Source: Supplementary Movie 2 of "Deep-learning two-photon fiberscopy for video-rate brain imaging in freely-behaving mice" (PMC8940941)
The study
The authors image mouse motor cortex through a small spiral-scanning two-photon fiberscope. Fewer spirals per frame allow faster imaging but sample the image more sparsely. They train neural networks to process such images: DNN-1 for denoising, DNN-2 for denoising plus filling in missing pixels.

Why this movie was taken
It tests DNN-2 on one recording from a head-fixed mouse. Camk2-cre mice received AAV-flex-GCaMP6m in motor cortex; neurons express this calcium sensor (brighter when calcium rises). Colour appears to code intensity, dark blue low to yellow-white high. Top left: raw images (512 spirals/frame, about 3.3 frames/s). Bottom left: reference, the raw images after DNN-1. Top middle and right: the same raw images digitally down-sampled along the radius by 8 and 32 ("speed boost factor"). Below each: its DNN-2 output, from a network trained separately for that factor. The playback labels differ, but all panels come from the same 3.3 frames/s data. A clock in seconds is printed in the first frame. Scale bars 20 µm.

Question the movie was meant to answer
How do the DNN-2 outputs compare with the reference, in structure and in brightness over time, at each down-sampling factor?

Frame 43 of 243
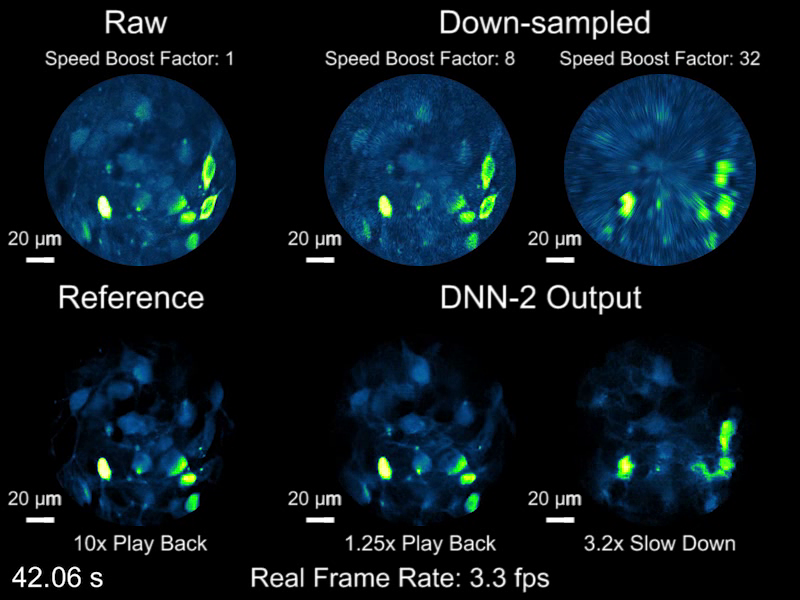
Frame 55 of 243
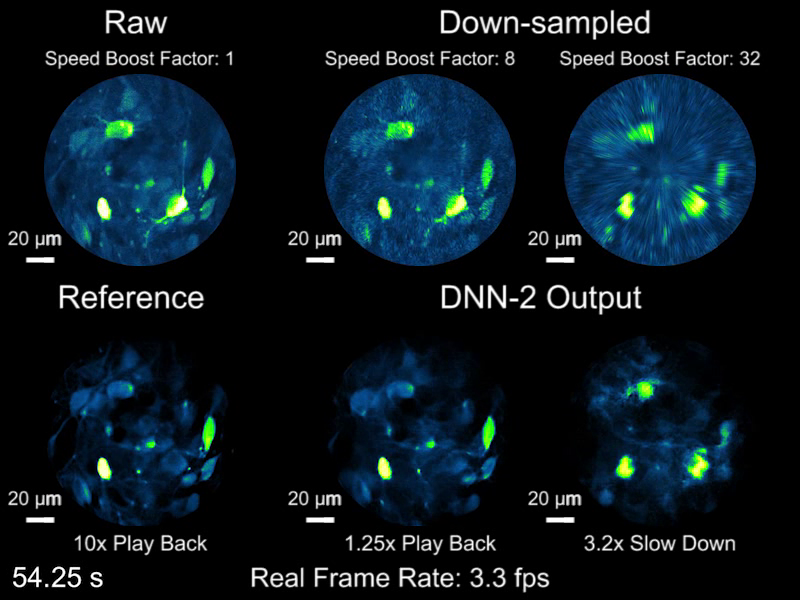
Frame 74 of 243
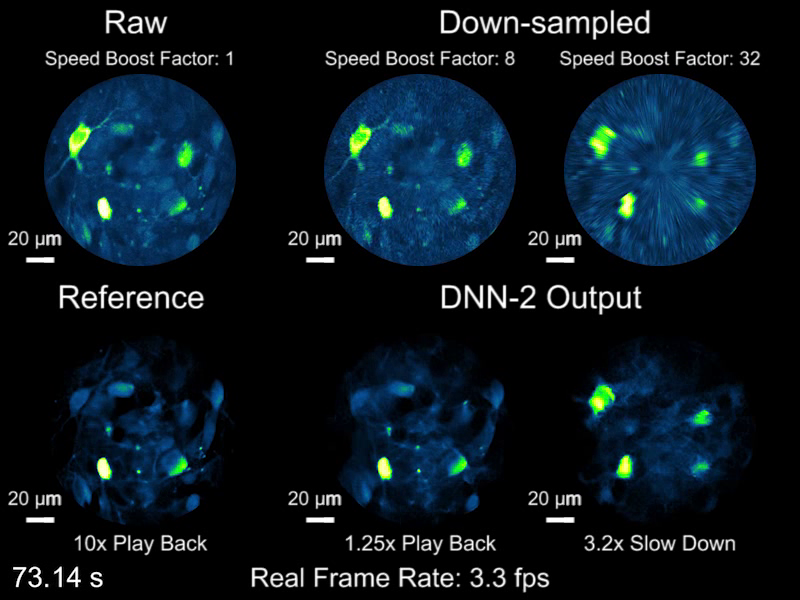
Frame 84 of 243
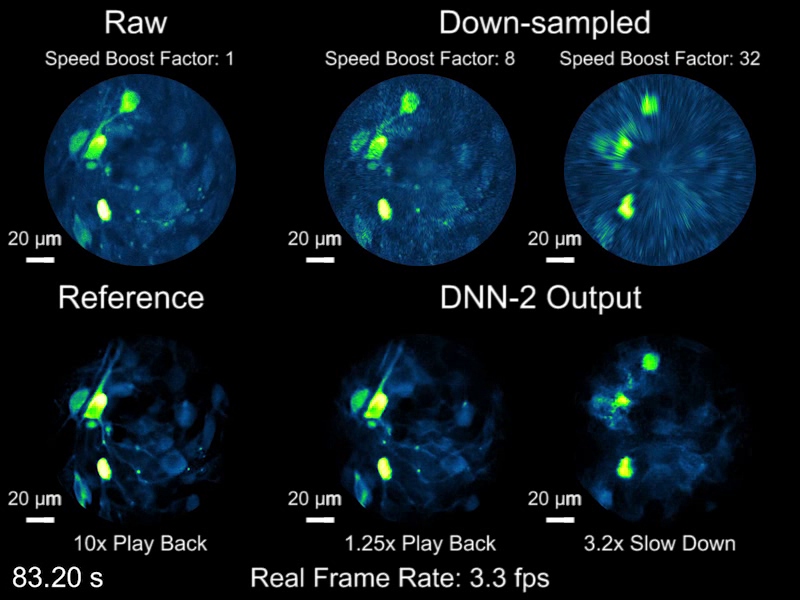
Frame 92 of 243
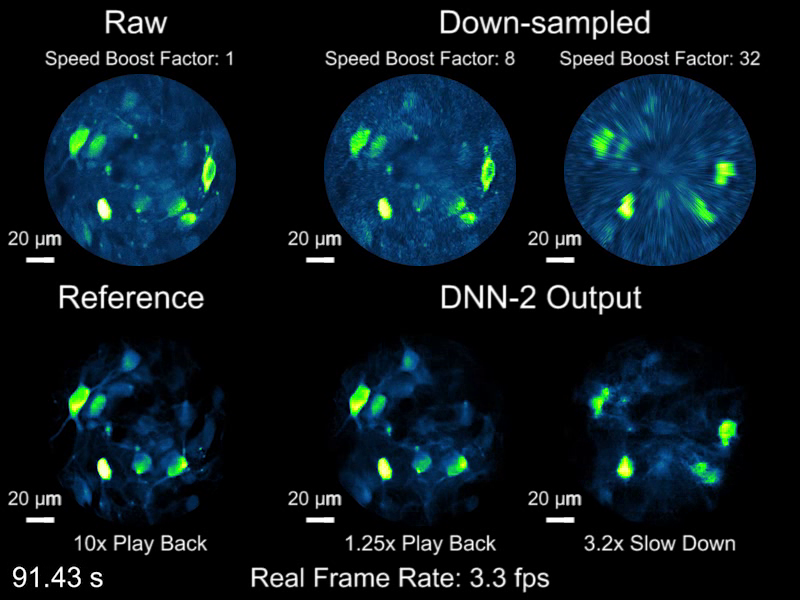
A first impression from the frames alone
The nuclear shadow may appear early in an event and stay lost during decay, even at moderate brightness. The frames show this cell with a dark centre early in events (raw 43, 92, 238; factor-8 output 97, 187, 190). At peak it looks filled (194, 201). It still looks filled when it has faded to mid-scale (factor-8 output 55-56, 125, 145-146, 208), about as bright as in the dark-centred frames. Display saturation hides a nucleus at the peak but should reveal it again at matched brightness later. My notes blamed saturation; this asymmetry suggests another reading: cytoplasmic calcium rises first, the nucleus fills later and clears more slowly. In other work nuclear calcium signals are slower than cytosolic ones, but that normally requires some GCaMP in the nucleus. Small focus shifts, an overlapping neighbour, or denoising that smooths away weak ring contrast could give the same look.

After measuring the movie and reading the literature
Neuron's dark centre fills, then outlasts its rim
In one mouse motor-cortex neuron, calcium events first light a ring around a dark centre, and after all three of its large fresh events the centre filled and stayed bright after the ring faded; a core that outlasts its rim, beyond control level, was also measured in 8 other neurons of this movie and 3 in a second one.

What could not be tested comes first: there is no nuclear label, z-stack or linear data, Movie 3 was not measured, and an intended negative control, the always-bright cell, failed to segment.

The first reader suspected that the spindle neuron at the right rim shows a dark nucleus early in a calcium event and loses it later, even at moderate brightness. The raw panel confirms this. At frames 182-188 the cell is a ring; by 192 it is filled; by 205-208 its centre is the brighter part. With masks from frame 238 alone, centre/rim is 0.44-0.67 at five onsets from rest and 1.5-3.3 late in large events. At nearly equal rim brightness it is 0.59 at frame 47 but 1.49 at frame 56. Across matched pairs the falling side is higher in 25 of 26.

Saturation alone cannot do this; a simulated single-time-course cell with clipping, jitter and noise shows no hysteresis. Denoising is excluded because raw images show it. Drift was slow and corrected.

The reader's rule needs amending. In 4 of 4 small events the ring persists four frames on (0.59-0.69), and is lost only in faint late decay. After 3 of 3 large events the centre holds much extra signal. Its half-decay after the large-event peaks is 9-13 frames against 5-8 for the rim; after small events the two are about equal. Size and repetition are confounded, and the colour scale and sensor are nonlinear, so a threshold is not established.

Other neurons agree in part. All 14 somata with matched frames are positive in sign, but only 9 of 13, spindle included, exceed their own left/right and up/down controls. In Supplementary Video 1, 4 of 4 are positive and 3 exceed controls; one visibly goes from ring to even disc.

The likeliest reading, inferred, is that some GCaMP6m is in the nucleus and its signal rises after and clears more slowly than the cytoplasmic one. Slow calcium and slow indicator behaviour cannot be separated. A second cell above this nucleus remains possible.

The paper averages whole somata and does not discuss nuclei in the passages and figures read. Nuclear GCaMP6m with slower transients is known from comparing cells; in culture, nuclear and cytoplasmic signals were nearly synchronous, which counts against a large envelope delay. What remains new is a within-cell time course in vivo, an unsurprising case. Two practical points: a static nucleus/cytosol ratio changes within a single event in this cell, and Movie 2's reference and factor-8 outputs run 1-6 frames behind raw.

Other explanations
1. Display saturation only: about 2%. Hysteresis exists at matched unsaturated rim brightness; the clipped null gives none.

2. Denoising smooths the ring away: about 1%. The effect is in the raw panel.

3. Focus or lateral shift: about 5%. Drift is slow, at most 3.3 pixels, and corrected; states follow event phase and recur. A brief axial shift tied to each large event is untested.

4. A second cell or process over the nucleus: about 10% for the spindle cell. The late signal sits in the ring's hole and 12 of 13 of its steps come with the rim. The same core-late order in other cells makes it less likely; untestable without a z-stack.

5. Indicator behaviour in the nucleus (slower unbinding, more buffering): about 20% as the main cause of the slow decay. It still needs nuclear GCaMP, so it is a version of the best explanation, not separate from it. A check's lack of any nuclear delay with a dye leans this way.

6. Geometry (partial volume, neuropil or neighbours at the rim): cannot be excluded for B, F, G, L, M and Video 1 cell g, whose values are at control level or lack a control; about 5% for the spindle cell.

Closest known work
PMC9699699 (GCaMP-X, eLife 2022; passages opened) is nearest in preparation. Same: viral GCaMP6m in mouse cortex in vivo; some neurons nucleus-filled by 4-6 weeks (nucleus/cytosol ratio >0.8); nucleus-filled or long-expressing GCaMP6m cells show wider, slower transients. Differs: compares cells and constructs. Left as new, in the passages read: nucleus and rim followed separately through one cell's events, with the background-subtracted ratio crossing 0.8 both ways within an event (one cell).

PMC1950097 (Eder & Bading 2007; passages opened). Same: somatic calcium generates nuclear transients in neurons. Differs, and speaks against a large envelope delay: in cultured hippocampal neurons with Fluo-4, nuclear and cytoplasmic time courses were virtually synchronous (0.6 Hz during firing), with no delay at 11.6 Hz uncaging and no decay difference.

PMC2262942 (GCaMP2; opened): the word "nucle" not found. PMC6872662 (mitochondrial against cytosolic calcium in awake motor cortex; listing only): same kind of comparison, other organelle.

From memory, not opened: nuclear-targeted GCaMP reports slower transients, and bursts raise nuclear calcium disproportionately. Leads only; they suggest the finding is ordinary in kind. The open-access search was limited.

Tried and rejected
Factor-8 and reference panels as primary evidence: rejected, they lag raw by a changing 1-6 frames. A single whole-record lag: poor correlations. Pixelwise lag map: a pointer only, biased by clipping and local averaging. "14 of 14 cells" as the headline: narrowed to 9 of 13 above their own controls; the Wilcoxon p=0.0001 treats cells of one field as independent and is not relied on. Linear low-pass of the rim: worst of three fits, but not physically excluded. Always-bright cell as negative control: segmentation failed, so that control is missing. A true nuclear threshold: not supportable from display data.

